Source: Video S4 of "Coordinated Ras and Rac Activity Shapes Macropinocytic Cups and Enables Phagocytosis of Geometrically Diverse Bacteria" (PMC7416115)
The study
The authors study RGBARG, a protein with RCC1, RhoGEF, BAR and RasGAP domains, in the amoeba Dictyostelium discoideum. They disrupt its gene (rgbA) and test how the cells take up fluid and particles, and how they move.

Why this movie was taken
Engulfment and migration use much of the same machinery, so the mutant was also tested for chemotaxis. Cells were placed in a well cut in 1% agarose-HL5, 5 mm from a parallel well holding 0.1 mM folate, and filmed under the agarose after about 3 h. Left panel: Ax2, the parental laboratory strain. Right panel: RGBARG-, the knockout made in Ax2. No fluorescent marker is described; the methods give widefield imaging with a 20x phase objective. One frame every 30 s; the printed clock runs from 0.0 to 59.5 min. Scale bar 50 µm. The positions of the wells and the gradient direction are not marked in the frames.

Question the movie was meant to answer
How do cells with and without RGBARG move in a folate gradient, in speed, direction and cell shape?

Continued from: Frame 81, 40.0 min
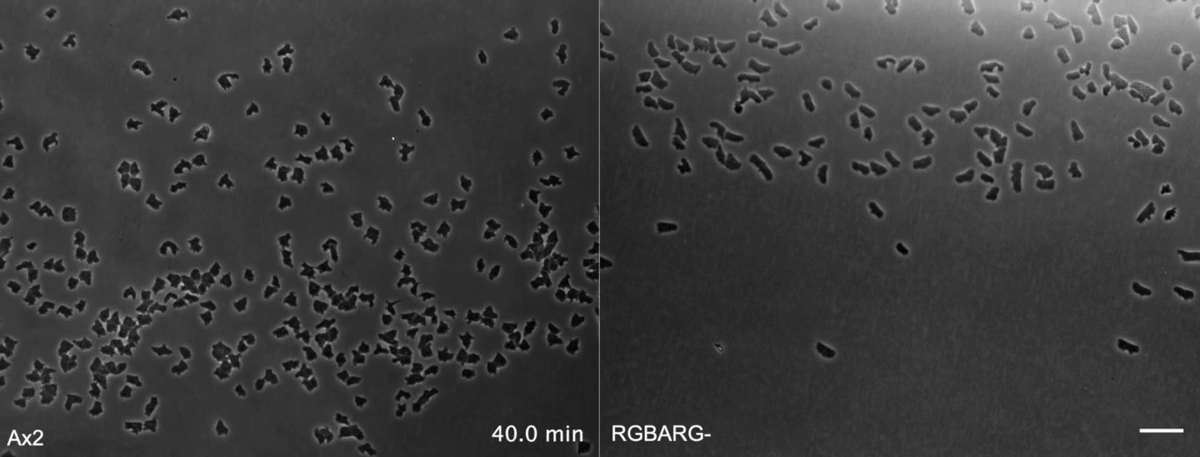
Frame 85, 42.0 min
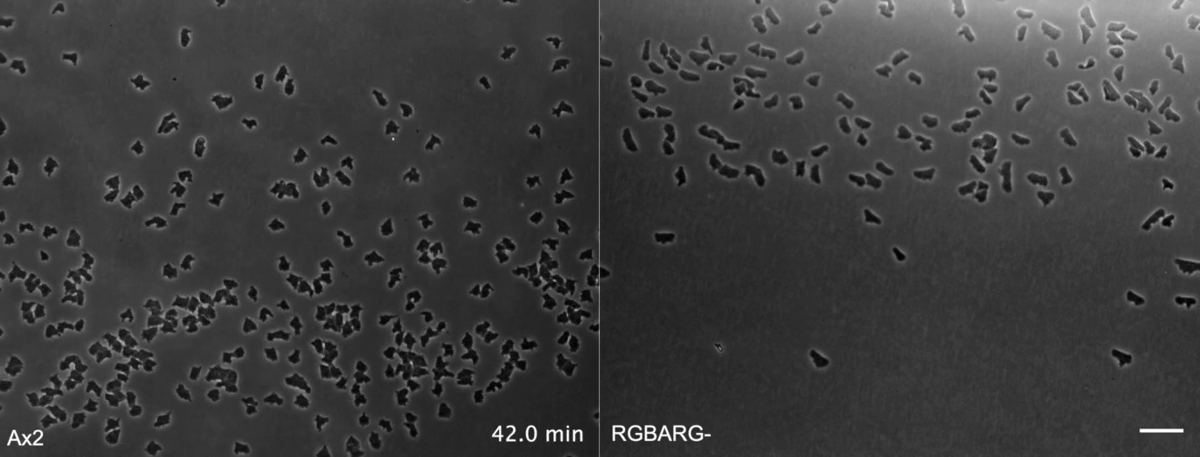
Ax2 cells repeatedly hollow their advancing side, then fill or reshape it without stopping. Near the trailing band, one deep crescent opening toward the direction of travel becomes compact within 30 s yet still gains about 26 µm in 2 min. Its neighbour and several others form similar forward-facing notches. The middle of the actin front probably stalls while its flanks push on. That would suit either a splitting pseudopod or a macropinocytic cup, and phase contrast cannot show whether fluid is enclosed. One unusually large cell, perhaps multinucleate or just thinly spread, advances about 28 µm alongside its clump, so area does not obviously set speed.

RGBARG- cells remain slower. The leader and the distant right-hand mutant both lose their even bar outline and become wedges, yet each covers about 12-14 µm (6-7 µm/min), another sign that front shape and speed are separable. The two daughters move farther apart: one advances into contact with a neighbouring mutant, the other crawls about 6 µm back toward the crowd, so sister cells need not share a heading.

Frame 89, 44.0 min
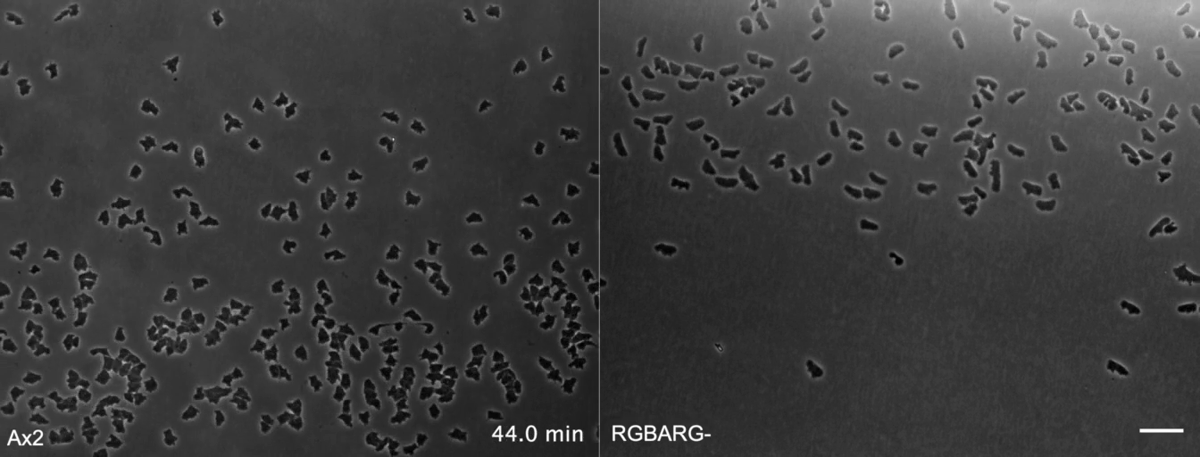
Two Ax2 bodies joined by a thin strand are pulling apart. They are already linked at 42.0 min, each trailing a tapered tail toward the other, and their own forward-pointing fronts carry them to about 70 µm apart by 43.5 min. By 44.0 a third cell has run into the middle of the strand, which is still unbroken on both sides. Two strong actin fronts probably diverged and left the middle behind; a multinucleate cell tearing apart by traction or a lingering bridge from late division would look similar. In the sparse ground behind, the oversized Ax2 cell that made the earlier dumbbell sprouts two or three forward prongs from one body, another contest between fronts. The unusually large cell in the crowd also spreads sideways while gaining about 20 µm, and the trailing band gains roughly 25 µm.

RGBARG- fronts in the open stay whole. A mutant just ahead of its crowd goes from upright to a flat bar facing the advance, and an inclined neighbour flattens too, supporting slow steering. The leader and distant right-hand mutant still cover only about 13 µm, although the latter reshapes from wedge to bar.

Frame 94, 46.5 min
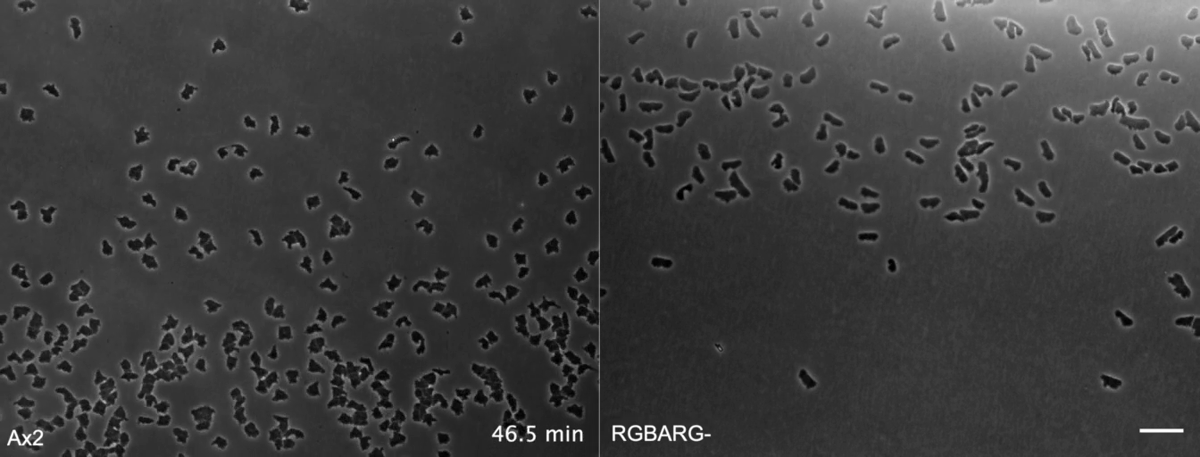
An Ax2 cell divides its own front in two without first rounding up. The oversized cell behind the crowd forks at 44.5 min, becomes a forward-opening arch at 45.0, and by 46.5 is two bodies of ordinary size on a thinning bridge. Spread fronts pulling apart suggest traction-driven fission, for which a multinucleate cell would be the obvious candidate, though nuclei cannot be seen. The earlier strand parts on one side by 44.5 min, freeing that body at once; the rest shortens onto the other body and the cell touching it by about 45.5.

Packed Ax2 cells can briefly line up their fronts without staying coupled. In the trailing band, four or five cells stand side by side from about 44.5 to 45.5 min and advance at roughly 14 µm/min; by 46.5 min the group has become a loose file along the direction of advance.

RGBARG- pioneers still cover about 14-17 µm (6-7 µm/min). The leader moves at right angles to its tilted bar, while another flattens squarely to the advance. A mutant at the crowd's edge curls around a small bright gap and gains only about 9 µm, possibly a cup competing with its front, though a bent edge would look similar.

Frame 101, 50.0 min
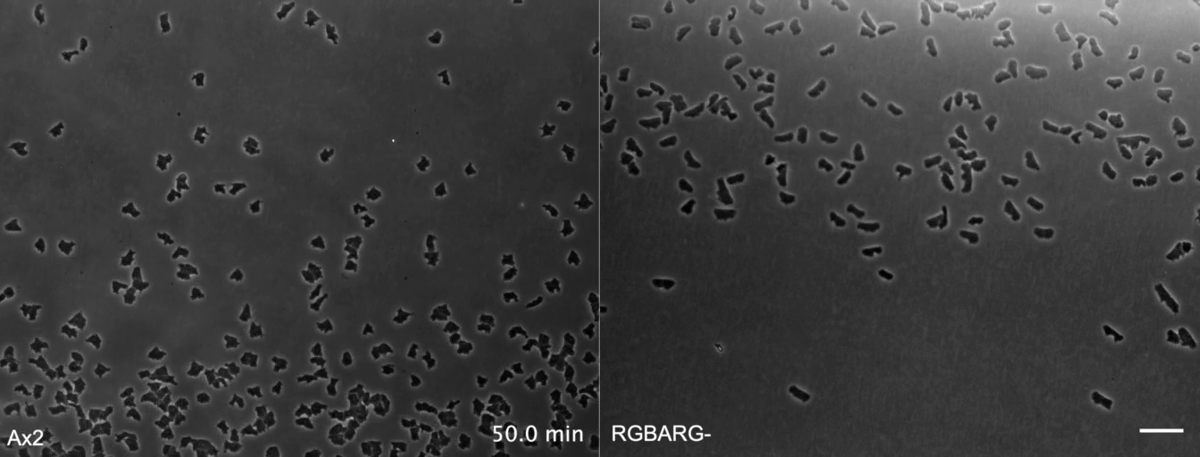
RGBARG- cells again turn by gradually swinging a whole front. An upright mutant near the pioneers becomes a slanted bar over about 2-3 min, but gains only about 11 µm, so the reorientation brings it round to the advance without speeding it up. A slanted mutant near the right edge stretches to roughly 40 µm yet covers only about 20 µm. The leader moves about 19 µm at right angles to its tilt, while a flat bar gains 24 µm straight ahead (5-7 µm/min). A wider Ras/Rac domain probably adds edge, not thrust. A second mutant divides: compact and nearly still, it furrows at 48-49 min and is two cells by 49.5, again with no long tether. The curled mutant's gap disappears by about 49-50 min as it becomes compact and gains some 18 µm; closure into a vacuole or simple unbending would look alike.

The bridged Ax2 bodies swing back into contact at 48-49 min before starting to separate again, so rival fronts can also converge. Other Ax2 contacts remain transient, files forming and breaking while the cells gain about 40 µm (11-12 µm/min). Mutants also stack into a file near 48 min and loosen, so such files are not peculiar to Ax2.

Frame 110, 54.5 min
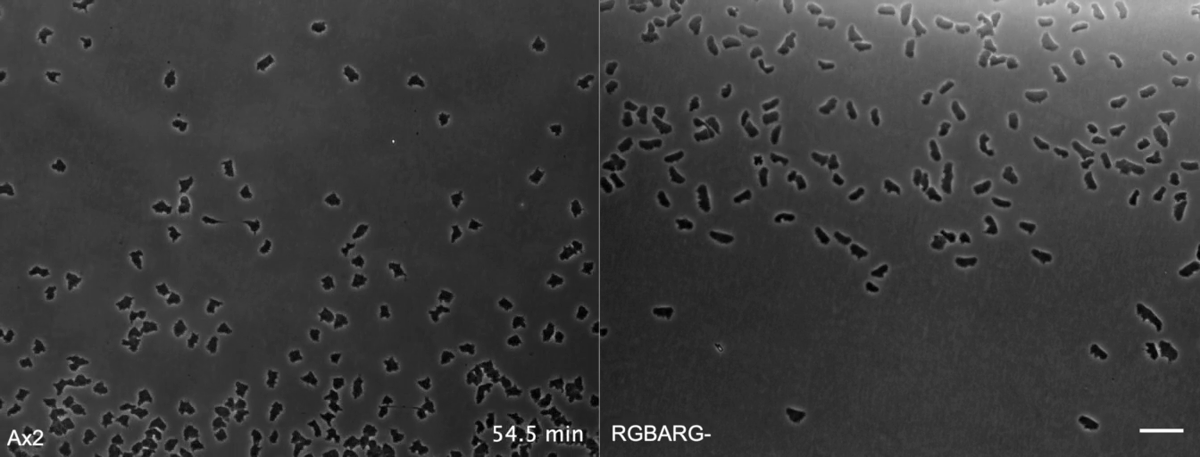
An Ax2 cell is being divided by the traction of its own opposing fronts, or so its history suggests. The two bodies it formed around 45-46 min, about 21 µm between centres at 50.0, draw their bridge out to a thread and stand about 51 µm apart at 54.5 min, the thread now barely visible. Each end keeps its own ragged front, and they diverge while advancing about 37-43 µm (9-10 µm/min), slower than a free neighbour at about 12. Their combined area matches the single parent, which had forked while still spread, so traction-driven fission is favoured over ordinary division, though no nuclei are visible. A second strand-linked pair in the trailing crowd is present from about 50 min and is still joined.

RGBARG- pioneers show no such splitting. The leader turns from a slanted bar into a wedge more nearly square to the advance while gaining about 25 µm, and a flat bar gains about 33 µm in the same shape (6-7 µm/min). At their crowd's edge one mutant is drawn into a thin band some 35 µm long against a neighbour, then shortens again by about 54 min. A cohesive Ras/Rac front would explain such recovery, but the mutant sample is small.

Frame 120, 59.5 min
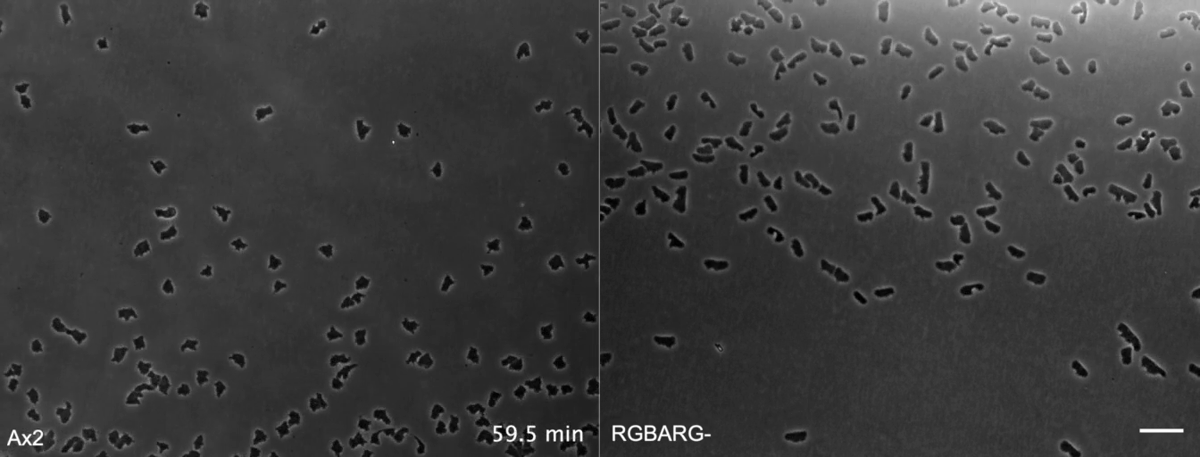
Ax2 fronts act independently even after a long tether. The thread between the two diverging bodies is gone by 55.0 min, and the smaller body continues as a small cell, advancing about 60 µm (12 µm/min), now as fast as its neighbours, so each half kept a working front and rear. The second pair's strand is lost from view by about 56.5 min. Not every dumbbell is a tearing cell: one at 59.5 min forms when two separate cells touch. One Ax2 cell also widens into a bar at 57 min and is compact within a minute; the mutant differs more in how long such shapes last.

RGBARG- pioneers keep single broad fronts and cover only about 25-37 µm (5-7.5 µm/min), the tilted one moving at right angles to its bar. The leader is now at 5 µm/min, down from about 7 early on. In the thickening mutant crowd headings scatter: about one tracked cell in six loses ground over these 5 min, against none in Ax2. Over the hour, RGBARG loss has roughly halved speed, 5.5 against 12.8 µm/min, while net outward migration persists. Persistent, poorly confined Ras activity with weak Rac-driven push remains a plausible but unseen cause.

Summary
Growing Dictyostelium cells, flattened under agarose, crawl outward from a crowd, presumably toward folate. In other work, a folate receptor acting through G proteins (PMC5969738) activates Ras and Rac, Arp2/3-driven actin pushes the front and myosin II retracts the rear.

Both strains are already under the agarose at 0.0 min. Ax2 cells rebuild their angular outlines within 30-60 s, consistent with small competing protrusions. Their pioneers cover about 10-15 µm/min, sometimes sideways, and from 7.5 min a broad wave follows. By 44.0 min it is low in the field, and by 59.5 min most of it has passed, although cells keep swapping contacts.

RGBARG- cells keep longer-lived, bar-like shapes and move flank first, mostly at 4-7 µm/min. They turn by swinging the whole front, as around 20 and 30.5 min. Some shorten and re-spread, and one front arches, nearly splits and finally carries its cell back toward the crowd (27.5-37.5 min). Two mutants stop, furrow and divide (35.5-37.5 and 48-49.5 min). Poorly confined Ras activity with weak Rac-driven push could explain the broad, slow fronts, but neither was imaged.

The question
The movie answers partly. Speed is clear: tracked cells average 12.8 µm/min in Ax2 and 5.5 in RGBARG-. The mutant leader takes 59.5 min to gain about 365 µm, slowing from about 7 to 5 µm/min, whereas the Ax2 crowd's edge gains roughly 100 µm between 23.0 and 33.0 min alone. Shape is also clear: mutants are smoother and elongated across their path, the long axis lying at a median 81° to the motion, and over one minute the axis of an elongated cell turns about 6° against 39° in Ax2.

Direction is unresolved. Both populations advance outward, so loss of RGBARG does not abolish net migration. Until 13.5 min the two are equally aligned with the advance. Later the mutants spread more (mean cosine over 5 min 0.68, against 0.92), although each holds its heading better from minute to minute. They also share a sideways drift, which a tilted gradient could cause. With no marked gradient, no-folate control, rescue or replicates, and different cell densities, chemotactic accuracy cannot be ranked.

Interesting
1. Mutant speed seems nearly independent of front width. The leader contracts from about 30 to 20 µm by 32.0 min and is back near 25 by 33.5 while holding about 7 µm/min, and among isolated mutants length and speed are only weakly related (correlation 0.16). Thrust per unit edge, adhesion or contractility might limit speed. Confidence is moderate. Test: image Ras, active Rac and F-actin reporters with traction measurements, and rescue with RhoGEF- or RasGAP-dead RGBARG.

2. One oversized Ax2 cell pulls itself in two: dumbbell and recovery at 39.5-40 min, fork at 44.5, two bodies on a bridge by 46.5, free by 55.0. It never rounds, unlike the dividing mutants, so traction-driven fission of a multinucleate cell is likely; modelling finds traction enough to start a furrow (PMC3343096). Other strand-linked Ax2 pairs (42-44, 50-56 min) have untraced origins. The separation is sure, the cause is not. Test: label nuclei and the membrane in both strains.

3. The Ax2 wave leaves sparse ground behind (44.0, 59.5 min), while mutants still fill theirs. Ax2 may steepen its own gradient by degrading folate, as reported for Dictyostelium elsewhere (PMC7066204); speed and loading could suffice. Confidence is low. Test: match densities and use a degradation-resistant folate agonist.

